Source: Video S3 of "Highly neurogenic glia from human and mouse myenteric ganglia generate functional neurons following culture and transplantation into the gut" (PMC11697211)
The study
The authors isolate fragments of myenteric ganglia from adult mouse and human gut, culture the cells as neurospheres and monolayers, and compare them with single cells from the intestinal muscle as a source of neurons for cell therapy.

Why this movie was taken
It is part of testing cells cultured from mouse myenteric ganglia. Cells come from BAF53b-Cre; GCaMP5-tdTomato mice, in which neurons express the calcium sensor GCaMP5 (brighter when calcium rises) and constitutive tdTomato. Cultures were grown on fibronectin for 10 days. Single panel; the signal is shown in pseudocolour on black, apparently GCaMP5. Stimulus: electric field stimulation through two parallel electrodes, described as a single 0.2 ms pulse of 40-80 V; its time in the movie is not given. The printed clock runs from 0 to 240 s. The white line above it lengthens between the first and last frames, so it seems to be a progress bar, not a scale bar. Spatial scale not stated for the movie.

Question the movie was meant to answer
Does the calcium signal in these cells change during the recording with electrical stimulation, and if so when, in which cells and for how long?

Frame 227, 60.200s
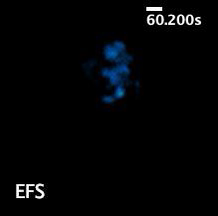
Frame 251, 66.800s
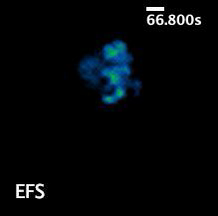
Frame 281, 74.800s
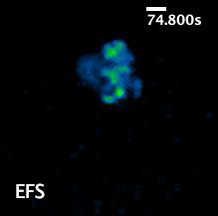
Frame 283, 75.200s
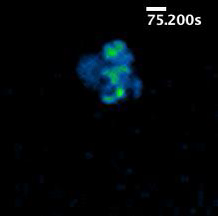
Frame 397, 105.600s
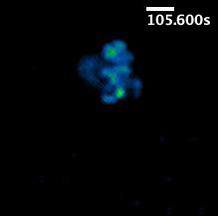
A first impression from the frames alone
Calcium ramps for about ten seconds, then turns over 11–12 s after each EFS label onset while the label is still on. Seen: in all three rounds GCaMP5 climbs slowly, peaks in most somata near 71–72, 131–132 and 191–192 s, and is falling before the label goes at about 75, 135 and 195 s. Established: a single shock gives a fast calcium rise in intact enteric neurons, and GCaMP5 responds in well under a second. Inference: one 0.2 ms pulse with simple spike entry does not predict this ramp. One simple reading is an undeclared train of about 10 s starting shortly after the label, with the fast fall marking its end. The alternative is a slow cell process (transmitter-driven store release, store-operated entry, or permeabilisation and resealing) with its own turnover time.

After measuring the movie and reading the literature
Cultured gut neurons' calcium peaks before shock label ends
In one cluster of lab-grown mouse gut neurons, calcium climbs for several seconds after each of three "electrical stimulation" labels and turns down at about 11–12 seconds, before the 15-second label goes; the paper's own trace shows this shape, and an undeclared train of shocks is a likely but untested cause.

What cannot be settled comes first: there is no stimulator log, no second EFS movie, and no TTX, calcium-free or dye control under EFS, so the cause of the turnover is untested. The counts below come from one cluster in one movie, from regions that share blurred light rather than from separated cells.

The observation holds. In neurons grown from mouse myenteric ganglia, GCaMP5 fluorescence rises slowly after each of three EFS labels, and 25 of 27 region-rounds peak before the 15 s label goes. The cluster peaks at 10.9, 11.7 and 12.0 s after nominal onset. The fall before label-off is partial, about 12–21% of the response in the median block, and lowR and right hardly fall. Drift, saturation, pseudocolour and the later-peaking haze do not explain it. Acetylcholine responses in the same study rise from 10 to 90% in 1.3–2.7 s, so the setup can show a faster rise.

What ends the ramp? A drive that stops abruptly near 11–12 s fits better than a smooth single-pulse response in 21 of 27 region-rounds, and better than a 15 s train with smooth adaptation in the same number. Synthetic data show that the pulse comparison can tell the two apart, though only weakly in one dim region. Six region-rounds, all from lowR and right, go the other way. Fitted durations vary between 6.6 and 10.6 s, and onset slips later over the rounds; neither is what a fixed programmed train with an accurate label would give. An abrupt stop also does not say whether the stimulator or the cells stopped.

The Methods state one 0.2 ms pulse. Yet Fig 4D marks EFS as an arrow of about 16 s, and the same group's muscle studies use 5 Hz trains of 15–30 s. An undeclared train whose true start and end differ from the typed label is the most likely reading (about 55%), ahead of a 15 s train with cellular failure (20%) and a true single pulse with a slow cell process (18%).

The paper already plots the shape: Fig 4D ramps for about 10 s, peaks about 11 s into the arrow and falls before the arrow ends, without comment in the text. Field trains and multi-second calcium responses in cultured neurons are known (PMC9795003). What remains is a reporting mismatch that matters to anyone reading these as single-shock responses; it is not new biology.

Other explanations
(a) A 15 s train as labelled, with cells turning over by themselves (spike failure, channel inactivation, clearance): about 20%. For: label and arrow match the group's 15 s trains; 3 of 27 region-rounds clearly prefer smooth adaptation. Against: 21 of 27 prefer an abrupt earlier end; a constant 15 s drive is worse in 26 of 27. Abrupt failure is not excluded.
(b) A true single pulse and a slow cell process (transmitter, store release or entry, permeabilisation and resealing): about 18%. For: Methods wording, slow start, slow tail, 6 of 27 region-rounds. Against: 21 of 27 fits. Only one smooth form was tested; a pulse-triggered process with its own sharp stop would escape.
(c) Imaging, focus or display artefact: about 5%. Against: drift, saturation, dim-region and haze checks. ACh clusters go from 10 to 90% in 1.3 and 2.7 s, so the setup can show a faster rise. Note that one of the 2 ACh clusters has its plateau maximum at 10.7 s.
Remaining 2%: none of these.

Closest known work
Nearest: PMC9795003 (opened, passages): cultured hippocampal neurons, platinum-electrode trains of 15 or 50 pulses at 9 Hz; about 30% of the peak in long trains comes from store release. Same: multi-second field trains and calcium transients. Differs: cell type, dye, declared train; I read passages, not its traces.
PMC10174245 (opened): cortical neurons, 20 s of 5 Hz field pulses, calcium followed; trace not seen.
PMC5816811 (opened): myenteric GCaMP3 neurons, single pulse or 20 pulses at 20 Hz; intact tissue, focal electrode.
PMC5215633 (opened): transplanted GCaMP gut neural crest cells answer point stimulation; no 11 s turnover in the passages.
PMC11385093, PMC10478362, PMC10954649 (opened): same group, 5 Hz trains for 15–30 s, muscle readout.
PMC11144385 (opened): enteric neurosphere neurons, patch clamp only in the passages.
Left as new: no biology; only the mismatch between Methods, label and trace, and its repeat over three rounds.

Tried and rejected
Pseudocolour artefact (index inversion, dim region). Drift. Haze as source. Imaging too slow (ACh movie). Constant 15 s drive, worse in 26 of 27. Smoothly adapting 15 s drive, worse in 21 of 27. Smooth single pulse, worse in 21 of 27. Failed runs: first ACh boxes too loose (redone with masks); phase correlation in a check (rerun in 26); a check returned nothing (rerun, split, as 40 and 41). Human movie viewed, not quantified.

